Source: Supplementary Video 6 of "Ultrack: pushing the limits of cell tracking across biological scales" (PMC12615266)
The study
The authors present software that considers many candidate segmentations of each cell and picks segments and links together, using consistency over time. They test it on 2D and 3D time-lapse recordings, including datasets from the public Cell Tracking Challenge.

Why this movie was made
It displays the software's output on challenge datasets, one after another with title cards. The first is worm (C. elegans), the last beetle (T. castaneum, spelled "Bettle" on the card). The paper's other 3D challenge sets are fly (D. melanogaster), a flat map projection of the beetle, and breast cancer cells; which of these appear in between is unsure. Left: computed segments and tracks in various colours (colour code not stated). Right: maximum intensity projection of the image, dark purple (dim) to orange-yellow (bright). The worm has XY views above XZ views; the beetle has one view of each kind. Worm contours came from a trained network, beetle contours from image intensity. No treatment is described. No clock or scale bar is visible in the frames supplied; many movie frames are repeats.

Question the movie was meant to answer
How do the computed segments and tracks compare with the cells visible in each recording over time?

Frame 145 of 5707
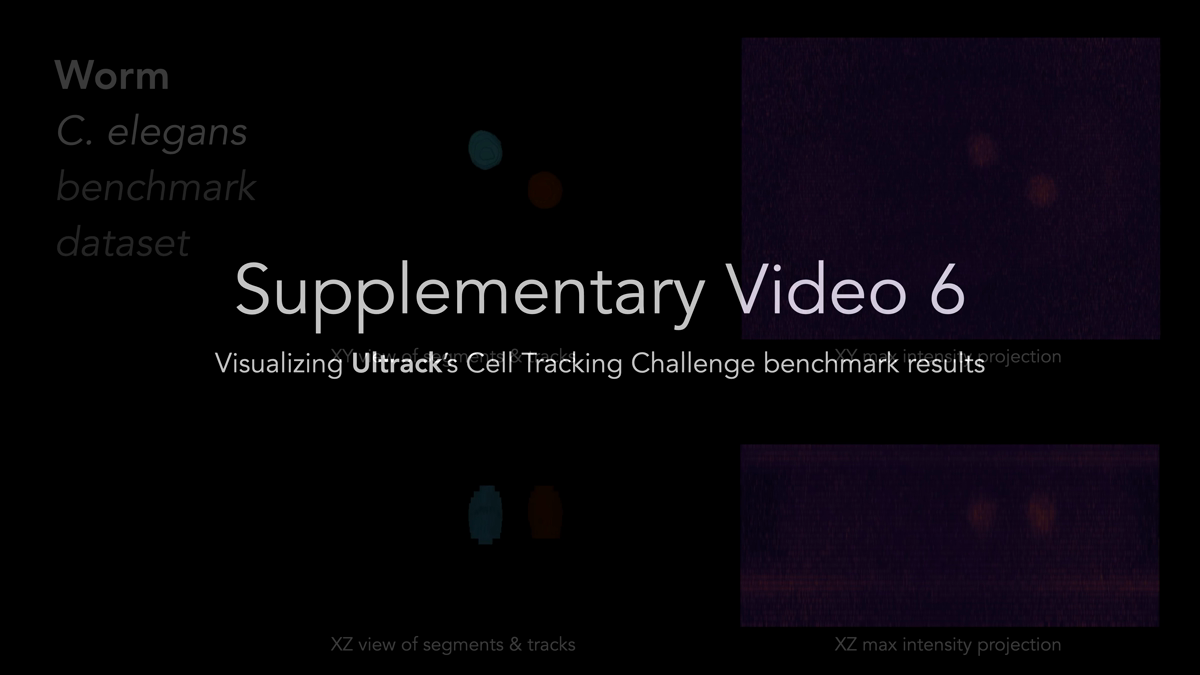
The system is a very young C. elegans embryo, in which the fertilised egg cleaves inside a rigid shell without growing, so each round of division gives more, smaller cells with smaller nuclei. In other work the worm's lineage is nearly invariant: the zygote divides unequally into a larger anterior cell, AB, and a smaller posterior germline cell, P1, and their descendants then divide on different clocks. The signal is probably a fluorescent chromatin marker, as is usual in worm lineage tracing, because only compact, rounded bodies show, while cytoplasm, membranes and eggshell stay dark.

Two separate nuclei are visible in both projections, each matched by one computed segment. They are small and lie close together at one side of the recorded field, which fits newly separated sisters better than AB and P1 resting apart along the egg. If so, they are probably the two AB daughters, with P1 itself in mitosis and its label too dilute to see. A plain two-cell stage remains possible, because the recording is still fading in. Their stretch along depth probably reflects poorer axial resolution rather than elongated nuclei.

The test is whether the software can follow each nucleus through mitosis and link both daughters to their mother. That should be easiest while nuclei are few, and harder as cleavage packs many small ones into the same volume.

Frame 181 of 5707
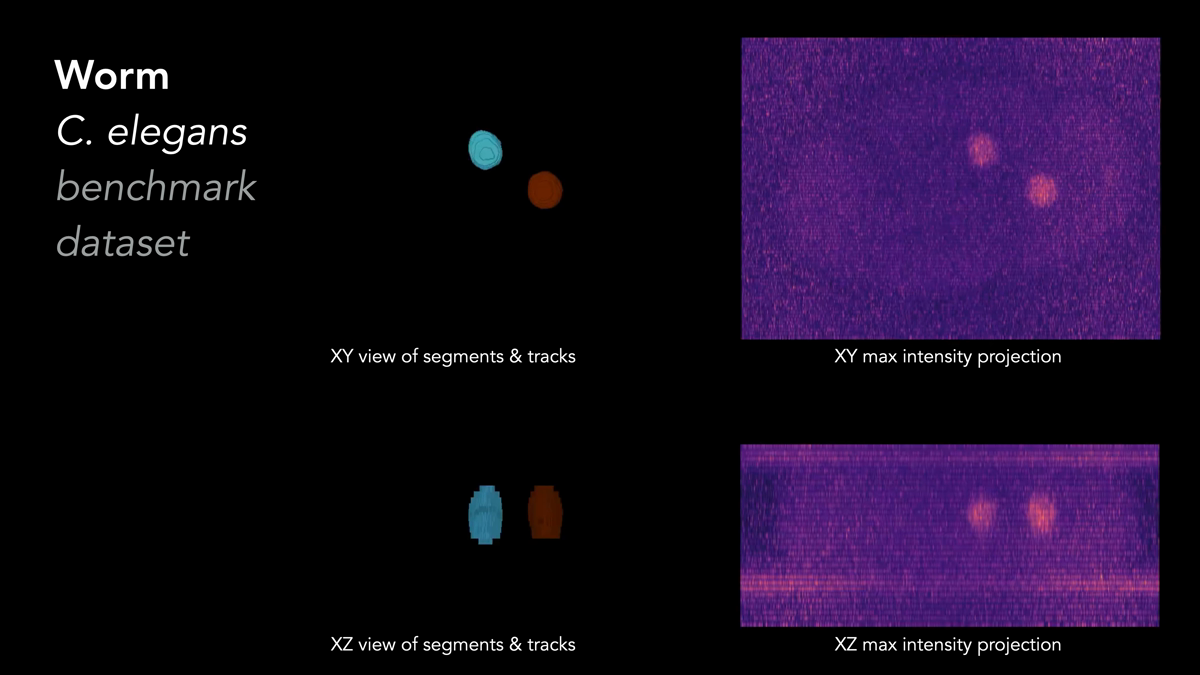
The embryo shows no visible biological change: both nuclei keep their position, size and rounded outline, with no condensation or splitting. Because the recording may simply be held on one time point, this says nothing about how long interphase lasts. The overall brightening is the fade-in, not marker accumulating.

A faint oval haze, probably the embryo's autofluorescence or unbound marker, shows that both nuclei lie close together in one half of the egg, only about a fifth of its length apart, while the other half holds no visible nucleus. AB and P1 in interphase should sit well apart along the long axis, so the pair is more probably ABa and ABp, newly formed from AB. AB divides before P1 in other work (PMC7972452), so the empty half would then hold P1 in mitosis. Both visible nuclei are only modestly brighter than the background, so P1's chromatin, with its free label released into the cytoplasm, could easily be lost. Two pronuclei before the first division are less likely but not excluded. Each visible nucleus still has one segment.

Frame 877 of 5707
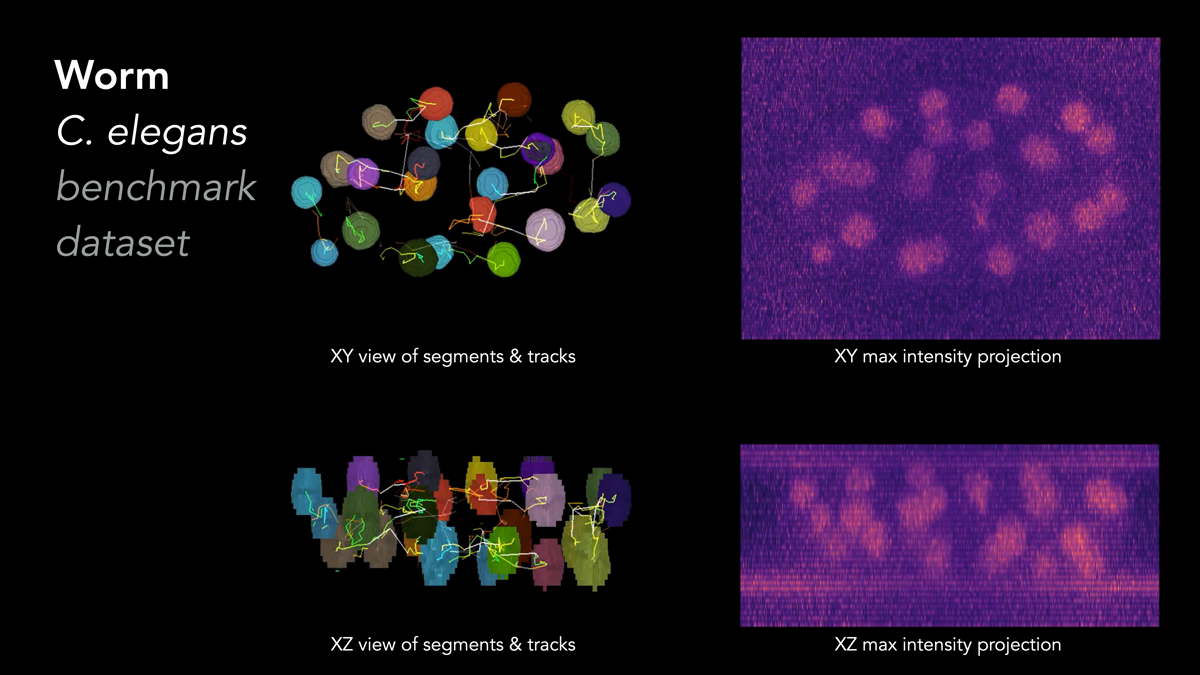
The embryo runs through several cleavage rounds, from two visible nuclei to about two dozen segments, filling the same oval. First, two small, dim nuclei appear together in the empty half and swell beside the starting pair into a four-cell diamond. No visible mother preceded them, so P1 was probably already dividing at the start, and the starting pair were ABa and ABp.

The next divisions show why P1 was missed: the two AB nuclei fade almost to background as they enter mitosis, then return as pairs separated partly along depth. Label probably disperses when the nuclear envelope breaks down, leaving little on the chromosomes. In other work ABa and ABp divide left-right, so that axis probably lies along depth here. The smaller nucleus at the side of the diamond, probably EMS, follows, and the one at the end, probably P2, divides last, which marks that end as posterior. Later, as the cycles drift further apart, thin, compact plates sit among rounded interphase nuclei, and the nuclei shrink as cytoplasm is partitioned.

Mitosis is also where tracking first fails. P2 keeps a bright, round nucleus for several time points while it carries only a small ragged segment, and one faint new daughter is covered by a sliver. Long, straight links often join separating pairs, fitting rapid anaphase movement, but some could be errors. Crowding now makes nuclei overlap in projection.

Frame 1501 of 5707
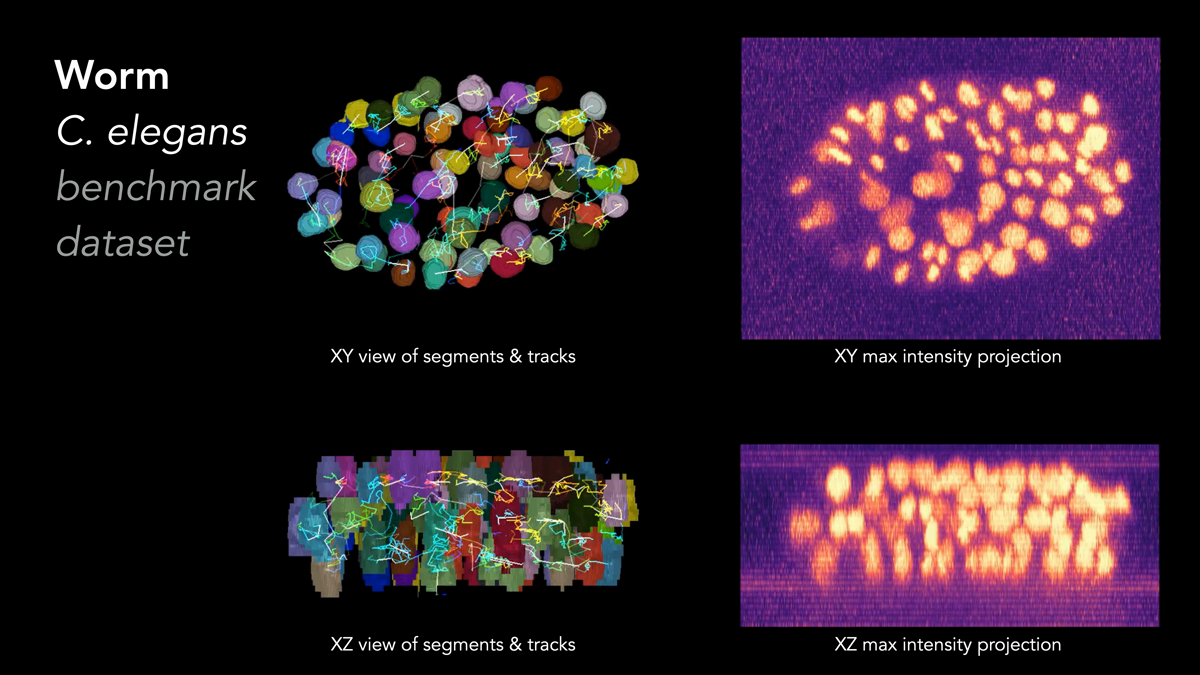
The embryo goes through two more broad waves of division, taking it from about two dozen nuclei to many dozens in the same egg volume. The first wave brings several nuclei near one end to thin plates almost together, then gives way to rounded interphase nuclei. After a quieter stretch, the second leaves many small, compact, often paired bodies, probably chromatin in or just out of mitosis. Such near-synchrony fits the AB lineage in other work.

The marker also brightens strongly, even in rounded nuclei and over a steady background, so condensation or display scaling alone cannot explain it. Embryonic expression of a tagged histone, incorporated into chromatin, is probable.

A few nuclei toward the opposite end stay larger and dimmer, and one is barely visible. They may be slower posterior lineages, including the germline, where transcription is repressed in other work; the barely visible one could easily be missed. Segments overlap heavily along depth, so individual division links can no longer be checked by eye.

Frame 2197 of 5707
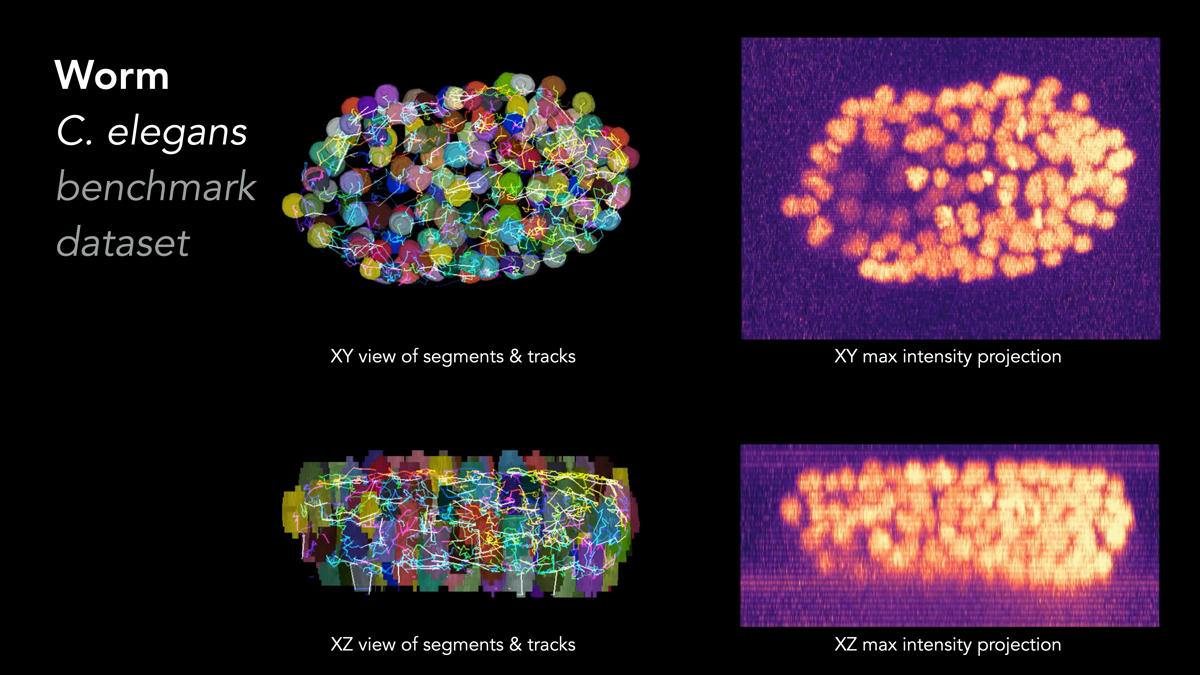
The embryo passes through a quieter stretch and then another broad cleavage wave, roughly doubling its nuclei to well over a hundred in an unchanged egg outline. Nuclei first re-form as rounded interphase bodies, but a couple of interior ones condense into bright plates while their neighbours stay round, so an internal lineage, perhaps E or MS, divides on its own clock. Most of the rest then turn compact and split into smaller nuclei; a few small bright bodies remain near the centre, probably late dividers.

The marker builds up steadily for most of this time, including through the division wave, so embryonic expression probably keeps pace with dilution among daughters. The two drops in brightness, one just after the previous wave and one just after this one, each fall within a single time point and dim the empty background too. They are imaging changes, not marker lost by the cells.

Several well-spaced, dim nuclei now occupy one interior patch in the probable posterior half. Since a maximum projection shows the brightest nucleus at each point, none above or below them is bright. They are too many to be germline alone, so weak transgene expression in a somatic lineage, perhaps gut, is more likely. Segments multiply too, but individual links remain uncheckable.

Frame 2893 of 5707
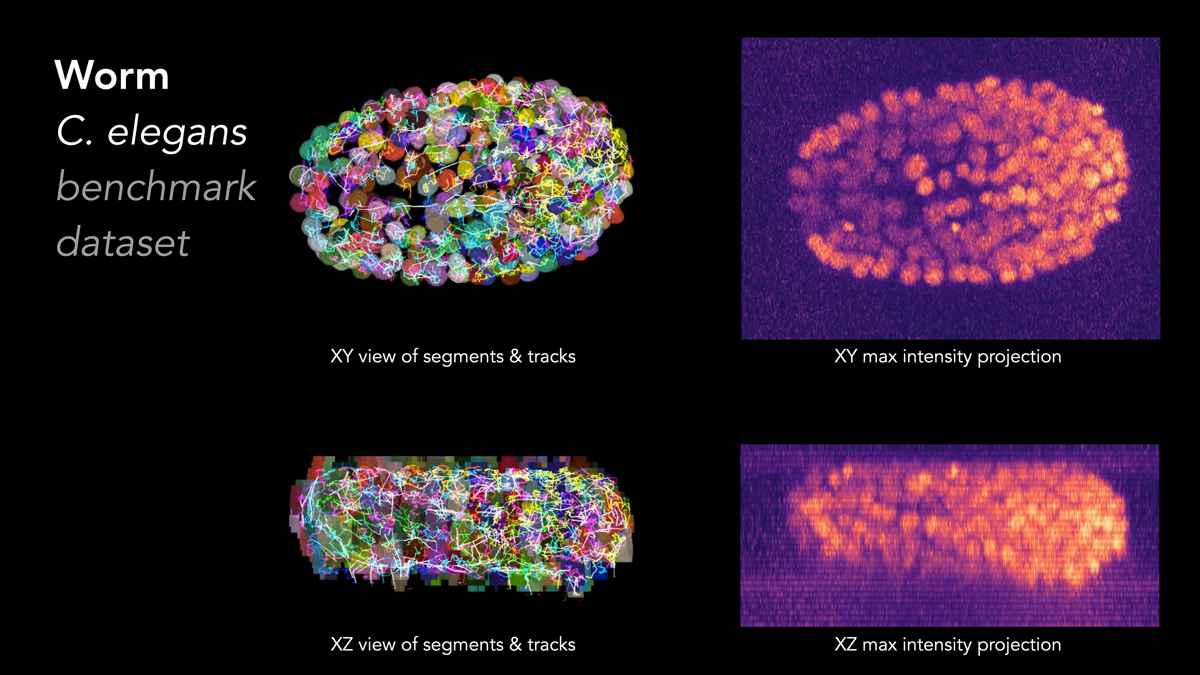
The embryo recovers from one cleavage wave and goes through another, again with no growth of the egg. Nuclei first round up, while one central nucleus forms a lone plate. Plates and compact paired chromatin then appear around the embryo's margin, with some nuclei lagging, before small interphase nuclei re-form. Counting the broad waves from the starting AB pair, this is the seventh and so probably the step from 128 to 256 AB cells, which in other work belongs to the roughly 350-cell stage (PMC7371654).

A few round nuclei remain well spaced along the centre and show no matching mass mitosis. They may be internalised gut or germline precursors, which cycle slowly in other work, so my gut guess for the dim patch is less secure.

The marker mostly builds up or holds steady. It drops abruptly before this wave and again at the end, each time within one time point and together with the empty background, so these drops are imaging changes rather than dilution, bleaching or lost expression.

After the wave, a few tiny, round, intense bodies appear, at least two inside the embryo and one at the rim of the crowded end. They stay single over several time points instead of separating into daughters, so dying cells with compacted chromatin are more likely than late mitoses. A long link across the sparse interior may be a tracking error.

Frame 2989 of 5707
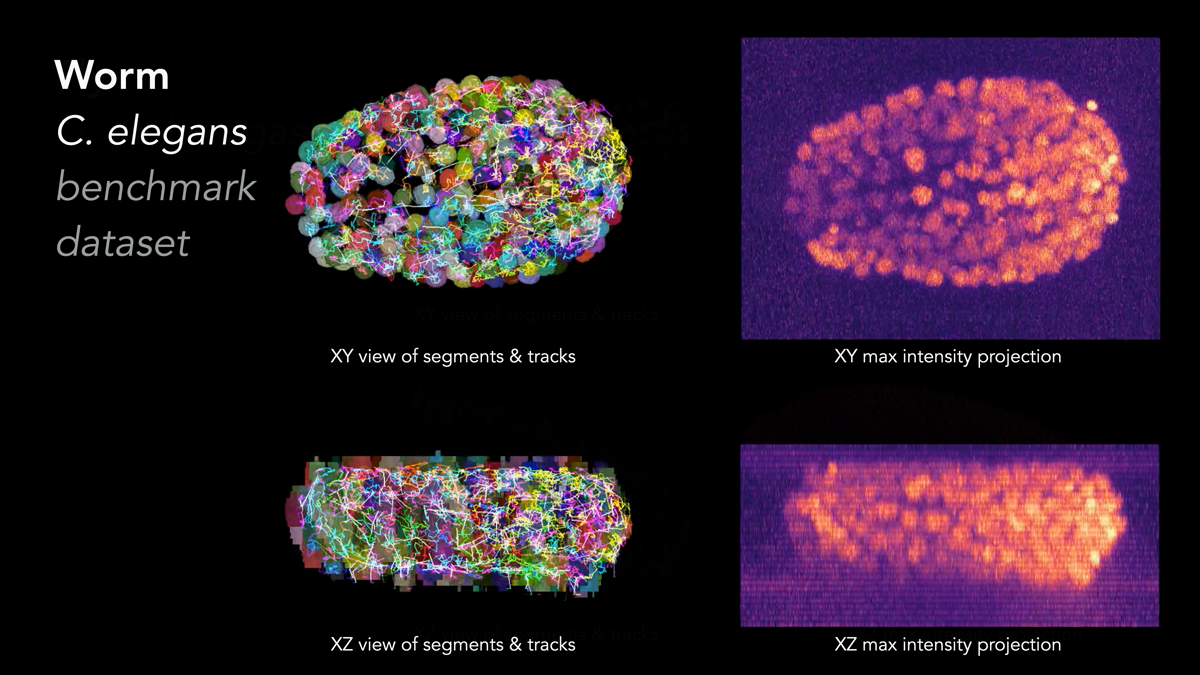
The embryo is in a quiet stretch between division waves: most nuclei stay rounded and the marker stays roughly level, with no broad set of metaphase plates or new daughter pairs. Cells still rearrange. Two bright central nuclei move apart without condensing, and segments spread further into the sparse interior, probably through small cell movements rather than a new round of cleavage.

The tiny, intense bodies persist. One at the crowded end, probably anterior because it is opposite the P2 end, comes to stand out beyond the nuclear rim, while at least one more stays inside the embryo. Their persistence without splitting argues further against late mitoses. Several dying cells with compacted chromatin would explain them together; the one at the rim could instead be a polar body, and no engulfment is visible to settle it. In other work, programmed deaths begin around this several-hundred-cell period.

The next recording is beginning to show through, so the worm recording is ending. The outline is still oval, with no fold or tail, so the movie covers cleavage and probably gastrulation but stops before elongation.

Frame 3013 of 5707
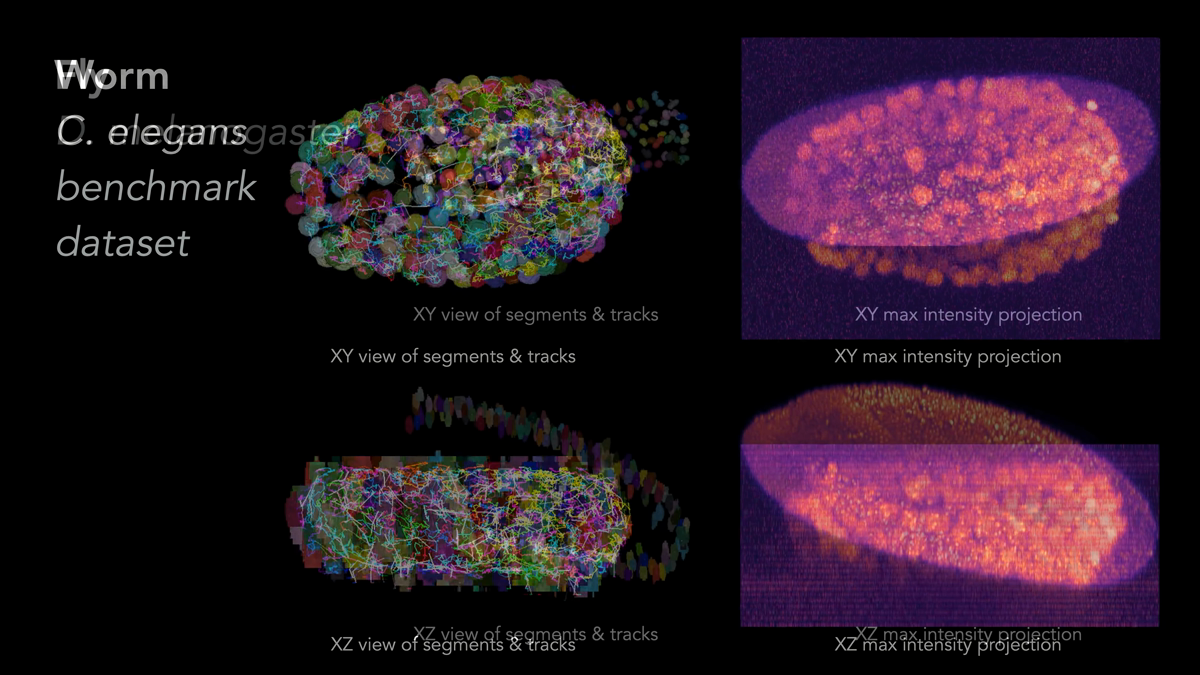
The worm embryo shows no visible biological change: its nuclei and the tiny bright bodies hold their places as the recording fades out, so the unchanged positions add nothing to the dying-cell or polar-body question.

A fly (*D. melanogaster*) embryo fades in over it, and the blend is not a worm transformation. The fly packs many small, point-like bodies, probably labelled nuclei, into a smooth ovoid egg. In other work its early nuclei divide in shared cytoplasm, then move to the surface and are enclosed by membranes as a blastoderm. Fly segments seen clear of the worm form a thin curved sheet along one face and around one end, which fits a surface layer, but the overlay hides the exact stage and any furrows.

The segments appear to cover only part of the embryo, although speckles extend further, so probably only a selected cell population is displayed. In the challenge's fly set, reference tracks follow early nervous system cells (PMC10333123).

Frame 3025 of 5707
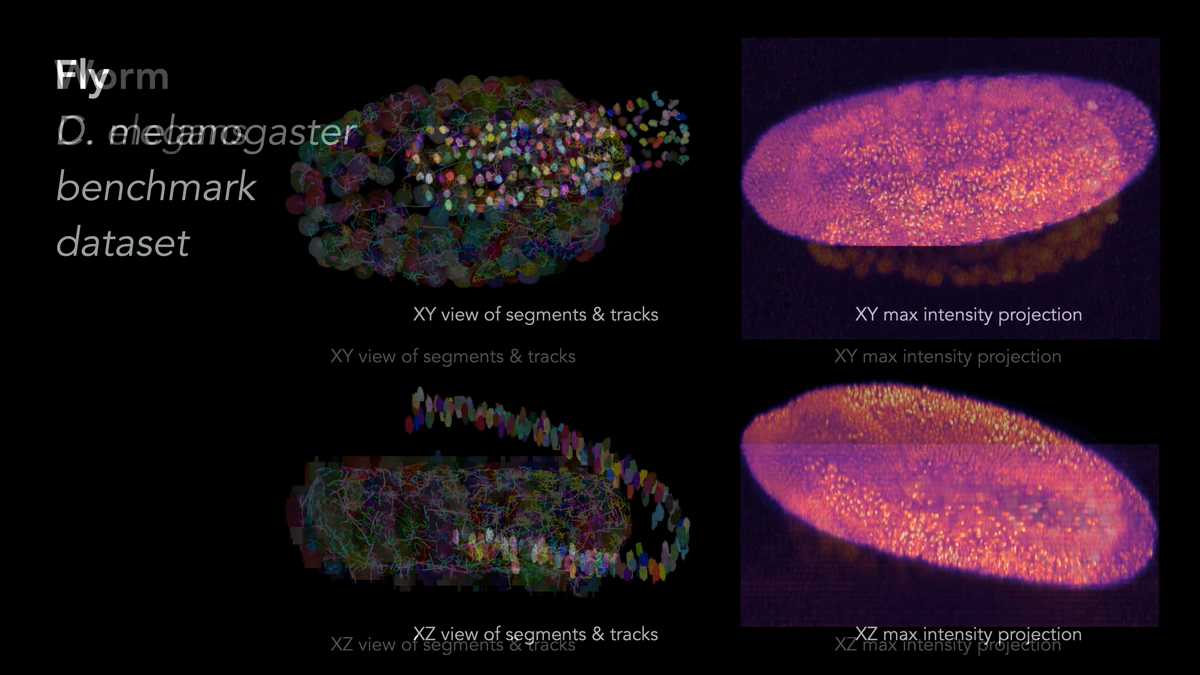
The fly embryo shows no visible biological change: its nuclei keep their places while the worm fades, so the brightening is only the blend. The clearer view does reveal more of its organisation. The tracked nuclei sit in a shallow layer that runs along one face, rounds one end and returns along the opposite face, leaving the core empty. That extends my earlier description, which stopped at the end.

In other work the germ band, the future trunk, lengthens by cell intercalation and wraps around the posterior end onto the dorsal side. A hook of tracked cells fits an extended germ band, with its neural precursors near the surface. Strips on the left and right flanks would look similar, so this is tentative.

The brightest nuclei are scattered through the same trunk region, while one end stays finely grained and dim. Expression probably differs between cells, though condensed chromatin in dividing cells could contribute. The fly segments show no clear trails yet, consistent with tracking just starting.

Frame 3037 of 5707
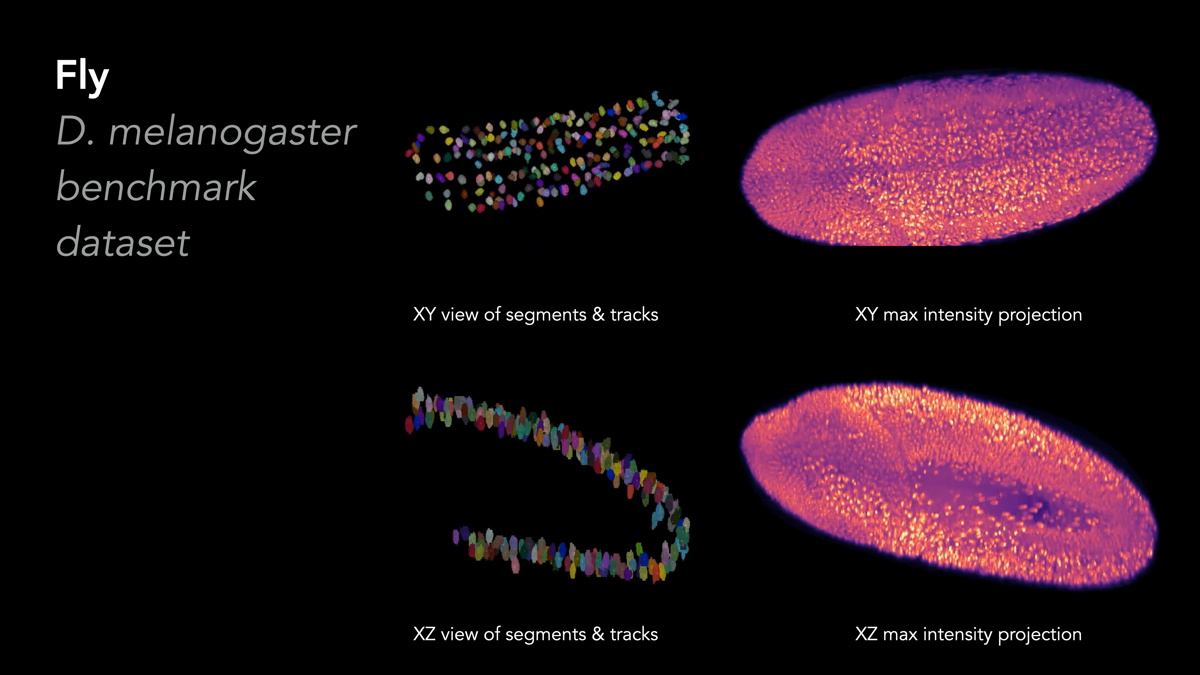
The fly embryo shows no clear biological change: the tracked cells hold their places and show no trails while the last worm image clears. The unobstructed view does strengthen the extended germ-band reading. In the XY view, a thin dark midline separates bright nuclei on the two sides, and the tracked cells form roughly parallel rows flanking it. This makes the flank-strip alternative less likely and fits paired columns of neural precursors, though the segments do not show cell identity.

Between the two arms of the hook, the XZ view shows a dark patch with well-spaced nuclei. This is probably amnioserosa, a thin dorsal epithelium of spread cells which, in other work, is stretched along the flanks when the germ band folds over the back. An oblique crease separates the finely grained end from the trunk. It is probably the cephalic furrow, which would make that end the head and the tracked bend posterior.

